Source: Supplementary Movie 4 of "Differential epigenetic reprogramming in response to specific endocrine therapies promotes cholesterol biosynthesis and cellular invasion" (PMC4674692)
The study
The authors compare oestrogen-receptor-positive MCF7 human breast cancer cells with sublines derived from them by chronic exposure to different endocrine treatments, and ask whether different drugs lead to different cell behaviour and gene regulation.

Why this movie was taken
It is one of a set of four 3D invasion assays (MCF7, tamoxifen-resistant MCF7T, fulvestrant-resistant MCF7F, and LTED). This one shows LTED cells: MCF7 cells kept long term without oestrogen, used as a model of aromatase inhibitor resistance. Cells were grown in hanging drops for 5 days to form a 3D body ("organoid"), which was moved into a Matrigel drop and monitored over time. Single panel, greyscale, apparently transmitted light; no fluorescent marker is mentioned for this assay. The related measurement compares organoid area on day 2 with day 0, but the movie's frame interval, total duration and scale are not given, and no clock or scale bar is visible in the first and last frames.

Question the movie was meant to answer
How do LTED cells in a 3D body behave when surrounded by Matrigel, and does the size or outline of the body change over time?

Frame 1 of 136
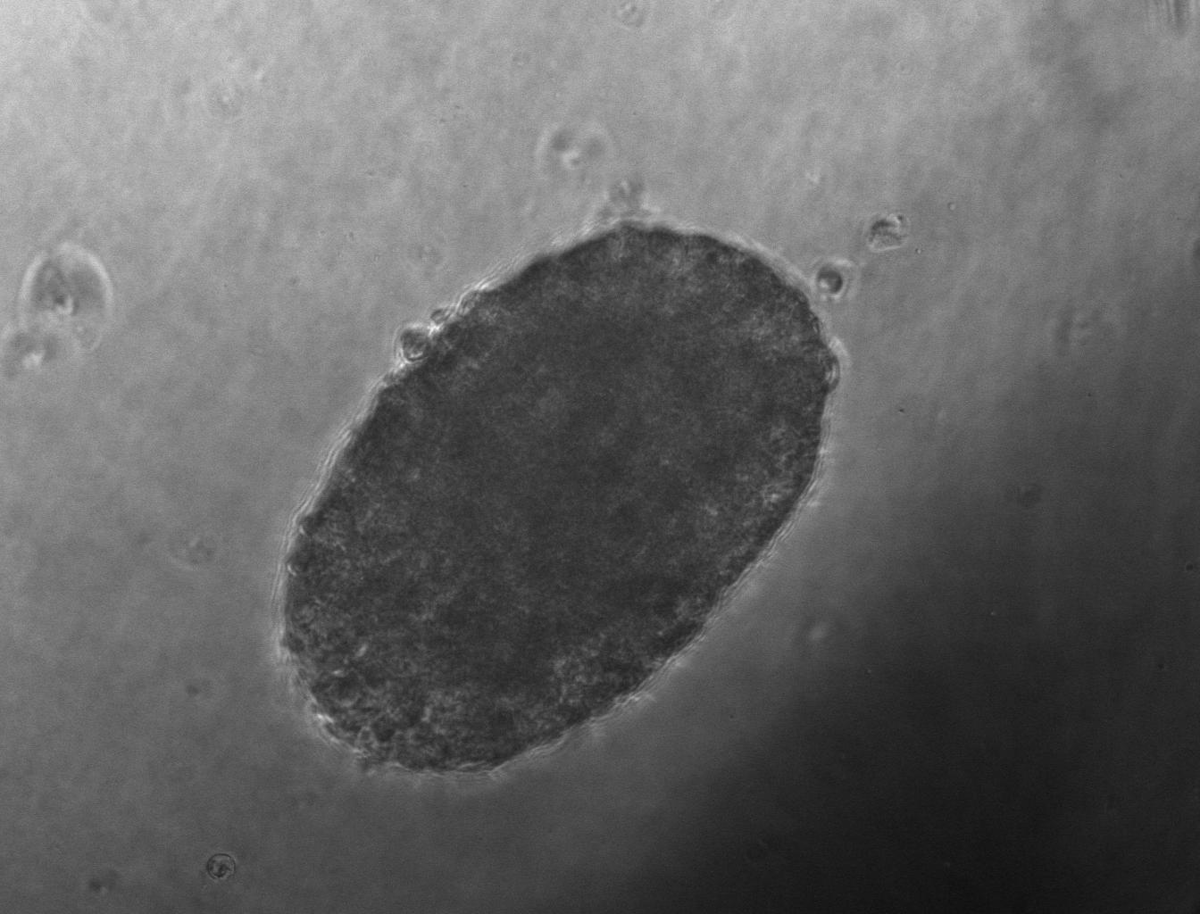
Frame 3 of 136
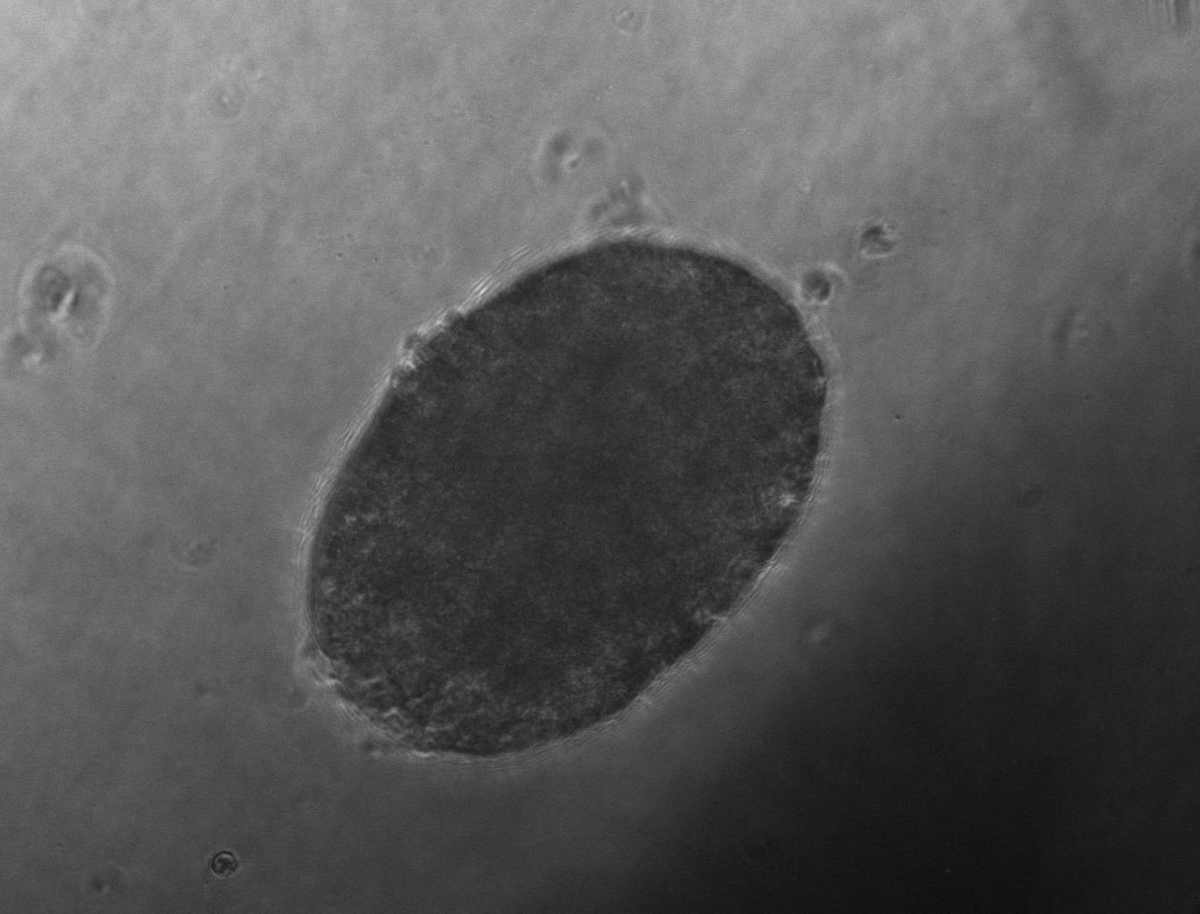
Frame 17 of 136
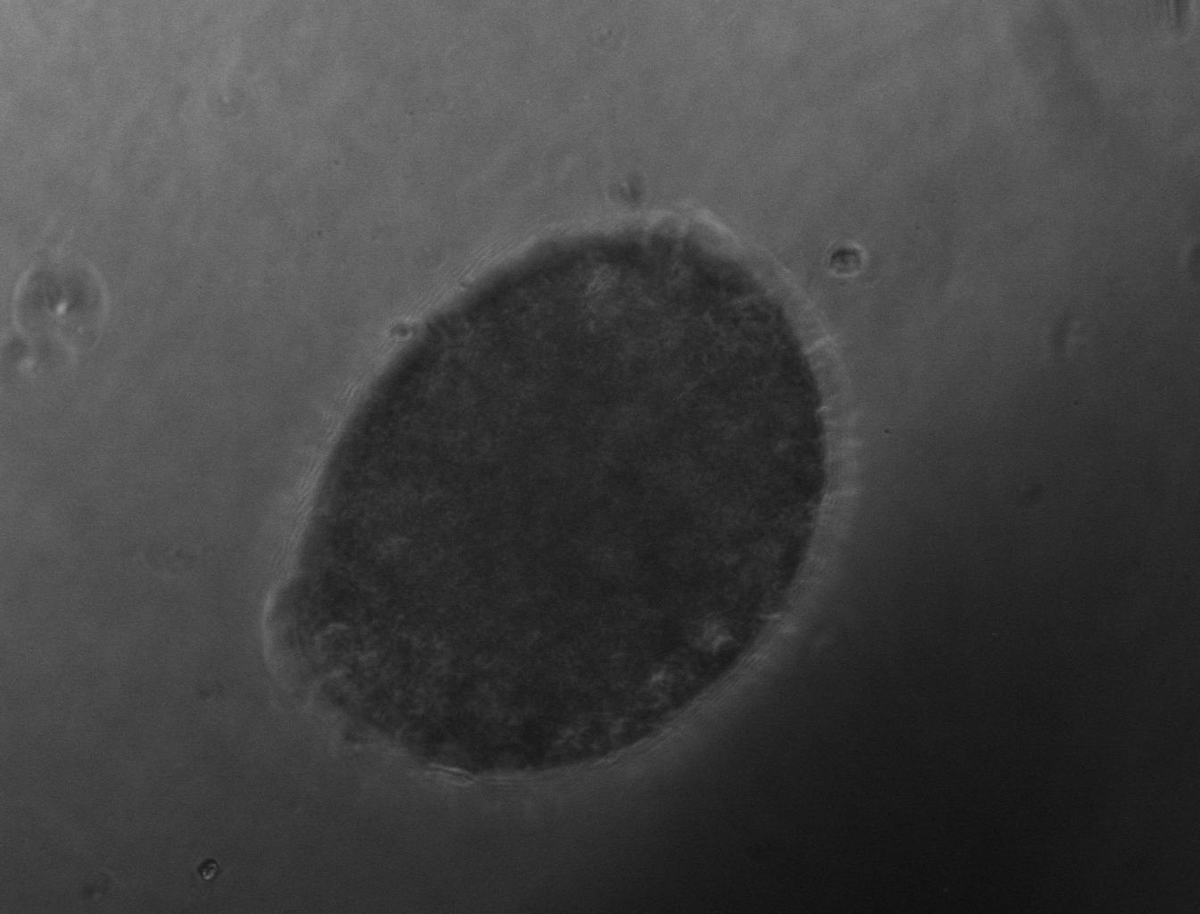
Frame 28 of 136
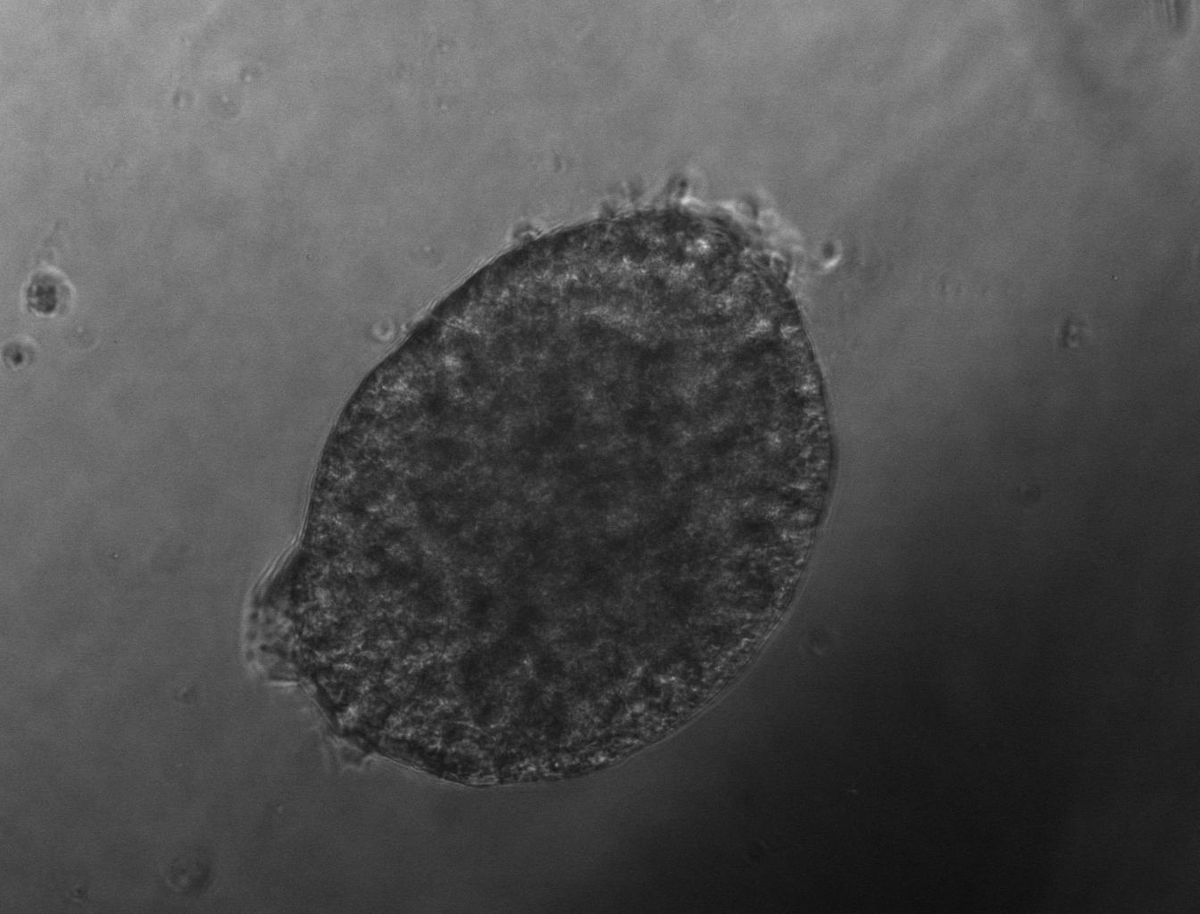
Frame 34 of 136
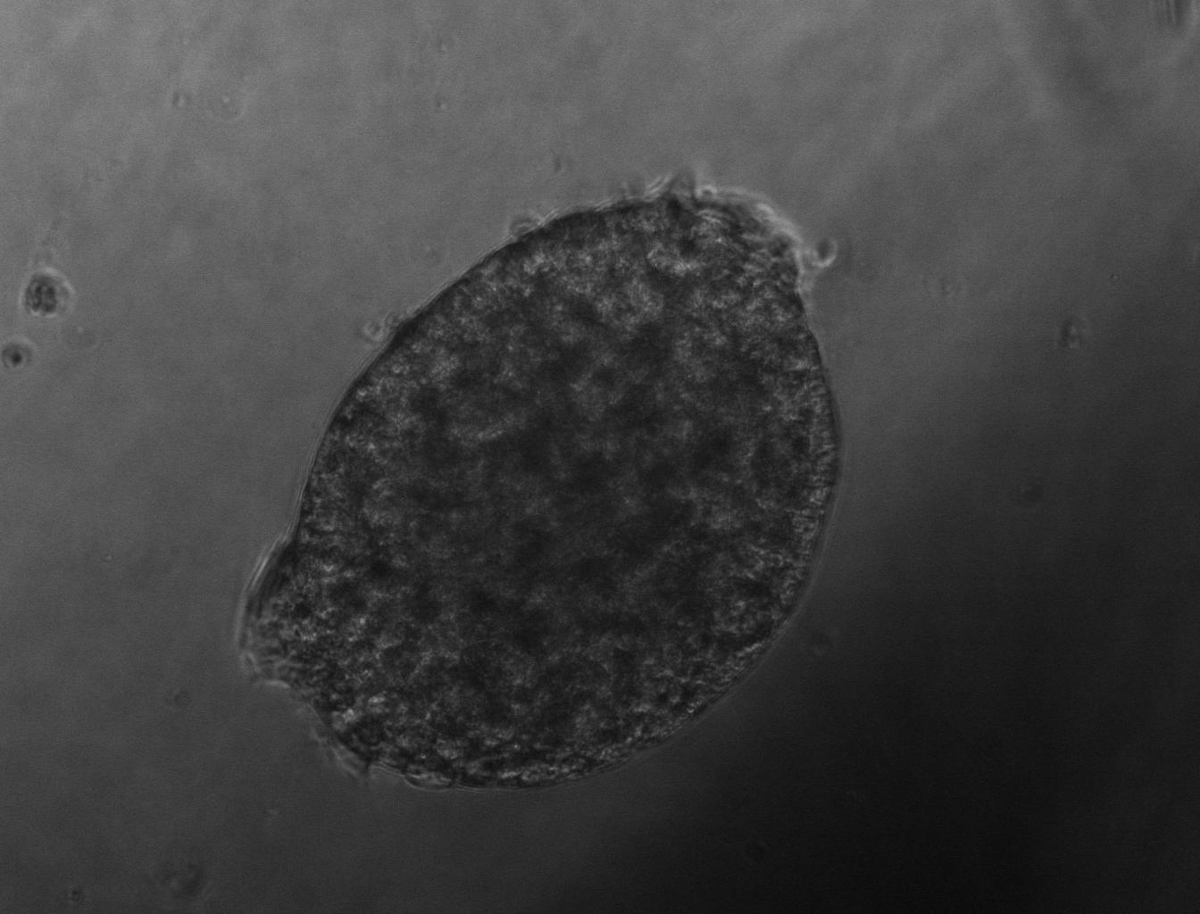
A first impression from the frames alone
Outgrowths may be seeded by rounded cells already sitting outside the rim. Seen: a rounded cell or small cluster sits on this flank from frame 1 and can be found at nearly the same place in successive sampled frames to about frame 43. The lower patch then spreads from that spot in frames 46-51. The dome likewise grows where a rounded rim cell is visible from about frame 28. The fringe begins near loose cells at its end. Both patches lie outside a dark rim that still runs behind them. Inference: externally attached cells, perhaps shed during transfer, touch the gel without being held in the smooth surface layer. They may spread first and then open the way for cells inside. The founder would then be a chance passenger, not a leader selected within the surface epithelium. Alternative: these cells were extruded at a weak point in the surface, so they mark the site without causing the outgrowth.

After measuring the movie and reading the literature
Rounded rim cells: often bystanders, founder role unproven
Rounded cells sit outside this tumour-cell ball near places where cell sheets later break out, but at three of six breakout sites no such cell founded the sheet as far as can be seen, and the other three sites cannot be decided without labelled cells.

The proposal is that cells stuck outside an LTED body found its outgrowths. What would decide it, labelled add-back cells, washed bodies or z-stacks, is not available, so the origin of the sheet cells is not seen. What can be asked is whether the rounded cells spread, and whether sheets need them.

On the upper-left flank there is a rounded cluster in frames 1-9, a blurred smaller body in 10-17 and a ring in 18-43. Only the last stretch tracks well (0.79-0.95); a focus and stage jump at 17/18 and a change at 9-11 break identity. At frames 43-47 the lower patch fills between ring and rim with several compartments, and the ring merges with its edge. It may have joined the patch or been overrun: undecided. So are a lower-left sheet that forms at a body seen earlier and the upper-right fringe, where several blurred bodies sit.

Three of six sites speak against founding. The dome's round cell tracks from frame 18 to 66 and is still a sphere at frame 62, while the sheet leaves the rim 30-40 px to one side at frames 45-46. The earliest bulge shows no rounded cell, though its first frames are out of focus. The right-flank sheet starts on the rim opposite a body still in the gel.

Two other LTED bodies could be tested. In the mock body a round cell and a bead cluster sit either side of bare rim where a sheet begins; their tracks weaken after frame 43, and the sheet later reaches the cluster. In the ethanol body a bead cluster stays round to frame 60 while the sheet starts well to its side. In all, 4 of 5 tracked rounded objects stay separate as the sheet begins. MCF7 rim cells give no outgrowth, weak evidence in a non-invasive line.

Results against me: main-movie positions do associate with earlier objects (p=0.002 hand-picked, p=0.001 automated), and so do mock positions (p=0.03). The first falls to p=0.12 with on-rim objects only, the second is partly circular, the third is confounded by blisters; ethanol shows none (p=0.41). Marking of weak spots cannot be told from coincidence.

For these three LTED bodies, breakout through local openings, with rounded cells mostly beside it, is the better reading (about 70%). Such breakout is known from breast cancer spheroids (PMC9498339). The source paper reports area change only.

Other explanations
A. External founder at one or two sites, the lower patch and perhaps the lower-left sheet (about 20%). For: bodies in place beforehand; the ring merges with the patch edge. Against: the lower patch fills first on the rim side of the ring and has several compartments in 3-4 frames, more than one small cell would be expected to make (inference).
B. External founders as a general rule (under 5%). Against: 3 of 6 main-movie sites, and 3 of 3 tracked objects in the mock and ethanol bodies.
C. Rounded cells pushed out mark weak points that later open (about 30%, one form of the best explanation). For: bead clusters appear at the rim before sheets in mock and ethanol; main-movie proximity. Against: those sheets start tens of px away from the clusters; ethanol shows no association (p=0.41).
D. Chance proximity (about 40%, the other form). For: angles picked after seeing the outcome; on-rim objects only p=0.12. Against: p=0.002 with all objects, p=0.001 automated, p=0.03 mock, all with stated flaws.
E. Artefact of identity: the frame 17/18 focus and stage jump breaks the track, so 'from frame 1' may join different objects. The outgrowths themselves are real.

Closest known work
PMC9498339 (opened at passages), the nearest paper opened: breast cancer spheroids wrapped in basement membrane; holes form and expand, cells come out through them, others trail behind leader cells. Same: breakout through local openings in an enclosing layer. Different: stained membrane, collagen gel, other cells; the passages do not discuss loose cells attached beforehand. What is left as new is only the small point that rounded cells on the rim of LTED bodies can remain round beside a starting sheet.
PMC10605924 (abstract only): long protrusions through a basement membrane help start invasion from inside.
PMC13768457 (abstract opening only): pre-invasive organisation influences MDA-MB-231 spheroid invasion patterns; not read for loose cells.
PMC6769856 (abstract only): KRT14-positive leader cells in ovarian spheroids, a selected-leader model.
Six searches found no paper stating that externally attached cells seed outgrowths; this is a limited search.

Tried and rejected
Hand-picked angle test: significant only when bodies lying in the gel are counted, and angles were chosen with the outcome known. Automated rim-texture test: main-movie p=0.001 is partly circular; mock p=0.03 is driven partly by large blisters; the outlines in mock and ethanol also catch loose cells. A template on the upper-left ring slid onto the rim, not used. Right-flank body as lens dust: rejected, it jitters with a distant loose cell. Ethanol movie's last frame repeats the opening view, not used. No wash, add-back or label test is possible in this material.

